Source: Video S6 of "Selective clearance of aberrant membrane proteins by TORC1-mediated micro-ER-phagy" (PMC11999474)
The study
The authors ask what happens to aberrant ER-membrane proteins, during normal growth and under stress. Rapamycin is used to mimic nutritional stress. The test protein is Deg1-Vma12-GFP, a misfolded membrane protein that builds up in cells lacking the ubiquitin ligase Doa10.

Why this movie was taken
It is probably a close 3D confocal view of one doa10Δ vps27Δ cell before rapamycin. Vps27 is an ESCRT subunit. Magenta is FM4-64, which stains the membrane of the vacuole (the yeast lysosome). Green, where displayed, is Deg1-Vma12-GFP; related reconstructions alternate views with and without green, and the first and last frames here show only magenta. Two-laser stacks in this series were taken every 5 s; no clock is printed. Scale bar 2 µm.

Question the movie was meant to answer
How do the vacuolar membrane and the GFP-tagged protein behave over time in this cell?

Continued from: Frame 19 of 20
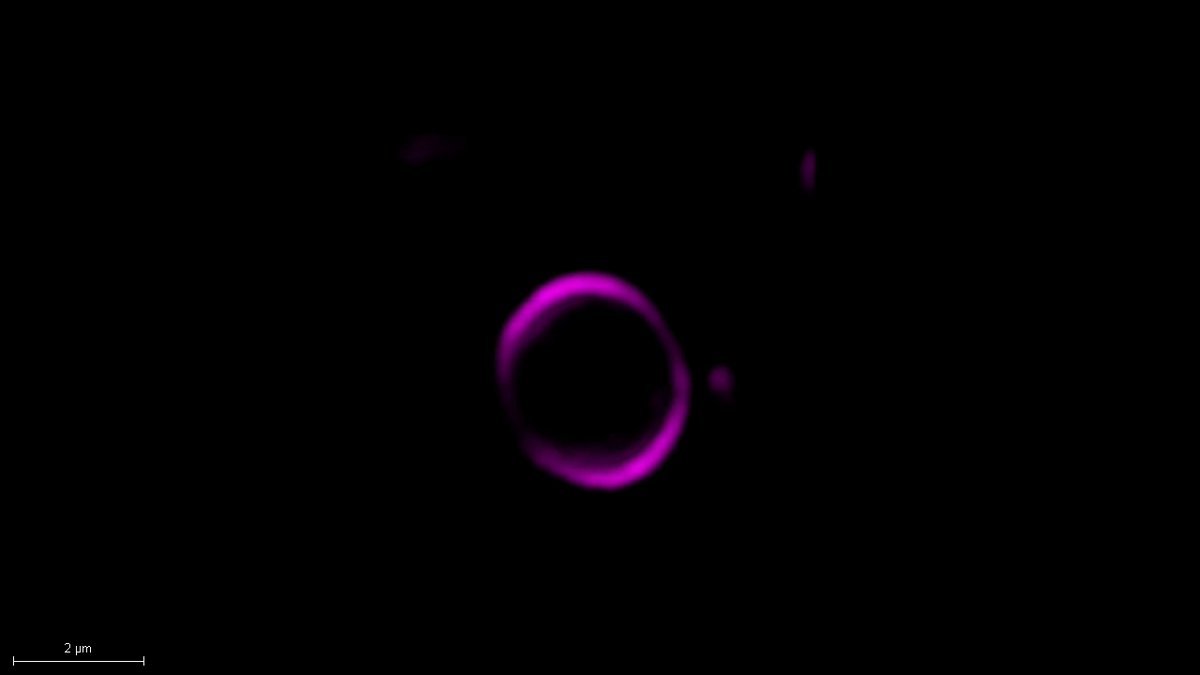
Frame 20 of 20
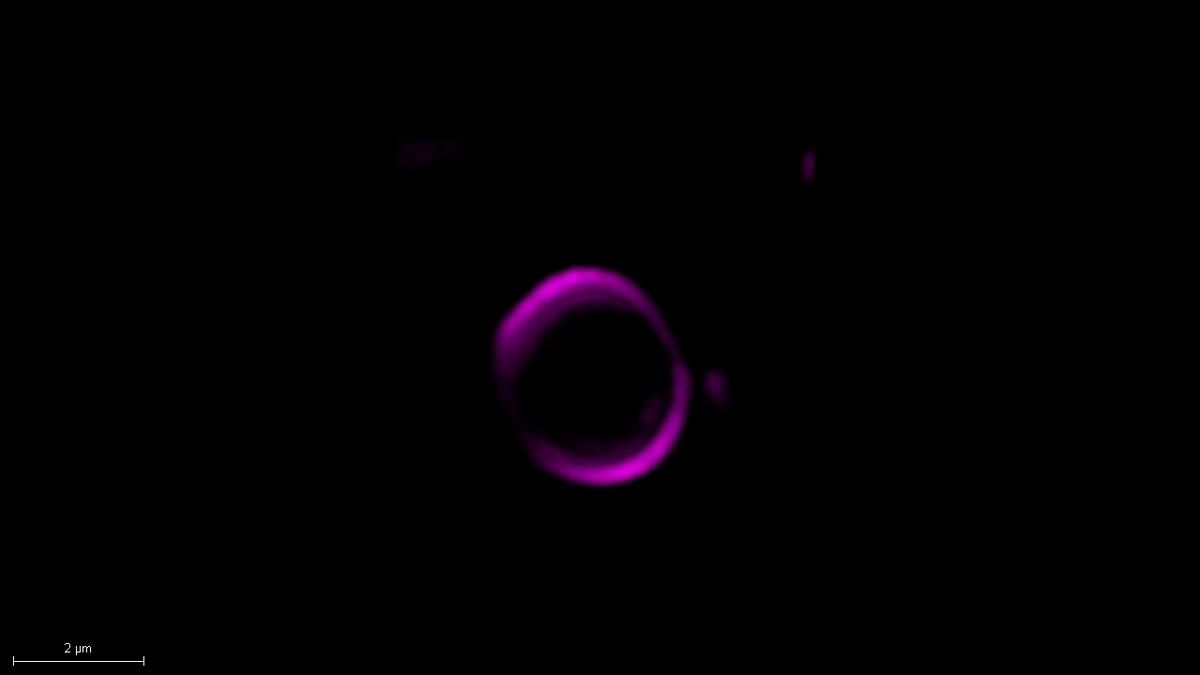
The vacuole ends the movie with its clearest candidate for an internal membrane structure. The weak inward body on the endosome-facing flank, already seen standing off the rim two steps ago, brightens two- to threefold over that earlier view into a body about 0.3 by 0.5 µm, with a narrow dark gap separating it from the rim. It could be a vesicle in the lumen or the tip of an invagination whose neck lies out of view, either of which would fit microautophagy. However, the upper inner band also broadens and becomes layered, so membrane or an outside body entering the sampled depth remains possible. No scission was seen, and the earlier knob faded.

The flank above the endosome straightens again over about 0.4 µm, while a shoulder sharpens on the opposite upper flank, so both deformations recur; the lower-pole bend rounds off. The vacuole nearly keeps its size and kinks toward the putative endosome, which elongates about 0.2 µm away without fusing.

The membrane is therefore dynamic even in this apparently untreated cell. Without displayed GFP, these frames cannot show whether Deg1-Vma12-GFP enters it.

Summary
Yeast degrades much of its membrane protein in the vacuole, whose boundary membrane FM4-64 outlines. If this is the doa10Δ vps27Δ strain, proteasomal disposal of Deg1-Vma12-GFP and normal ESCRT sorting are both impaired. Uptake by the vacuolar membrane itself is then the interesting route, but not an untouched one: in other work, microautophagy of vacuolar membrane proteins also depends on Vps27 and is hindered in ESCRT mutants after rapamycin [PMC6744375, PMC7542719], although ESCRT-independent forms may exist.

The cell kept one vacuole about 3 µm across for all 20 frames (about 95 s; a companion reconstruction of what appears to be the same cell prints 5 s per frame), with no resolved fusion or fission. Its membrane flexed continually. An initial corner relaxed by frame 3 (10 s), and a lower-pole bend formed by frame 7 (30 s), then softened and returned several times. An inward patch at frame 12 became a knob at frame 13 (60 s) and was gone by frame 16 (75 s). A second inward body stood weakly off the endosome-facing rim at frame 18 (85 s) and was brightest at frame 20 (95 s). A putative endosome hovered about 0.1 to 0.5 µm outside without visible fusion. Scission was never seen.

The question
The movie answers the question partly for the membrane and not at all for the protein. The vacuolar membrane is pliable, bending and relaxing within 5 to 10 s at nearly constant size (frames 1, 7, 11, 16 and 20). Inward structures at frames 13 and 18 to 20 are compatible with microautophagy, but the first faded and the movie ends as the second becomes clear. Neither shows a closing neck or a vesicle released into the lumen. The companion reconstruction, when turned, shows the vacuole's deeper wall inside the rim, so the inner band is most likely that wall, and changes in sampled depth could explain the inward structures too. GFP is not displayed, so Deg1-Vma12-GFP cannot be placed at the membrane, in the lumen or elsewhere. Strain and treatment also remain uncertain.

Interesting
1. The lower-pole bend recurs at nearly the same place (frames 7, 10, 13 to 15 and 19), perhaps because the nucleus, a lipid droplet or another contact presses there. Confidence is moderate for recurrence and low for cause. Labelling the nuclear envelope and lipid droplets, then disrupting nucleus–vacuole junctions with nvj1Δ, would test this.

2. The putative endosome approaches and retreats repeatedly without fusing (gap about 0.1 µm at frame 7, 0.5 at frame 12, 0.2 at frame 16). It could be loosely tethered or confined. Its apparent width, about 0.3 µm, is near the resolution limit, so it gives no evidence of the enlarged endosomes known in ESCRT mutants. Confidence is low, because its identity is unknown. An endosome marker, 3D tracking and comparison with VPS27 cells or HOPS-tether mutants would help.

3. Two opposite dim sectors keep their orientation to within a few degrees in all 20 frames while the membrane flexes, and dye faintly bridges them at several times. A different vacuole in another movie of the series is dim along the same axis. That points to polarised excitation of an oriented membrane dye, not lipid domains, which would not be expected to align between cells; confidence is fairly high. Rotating the polarisation should move the sectors.

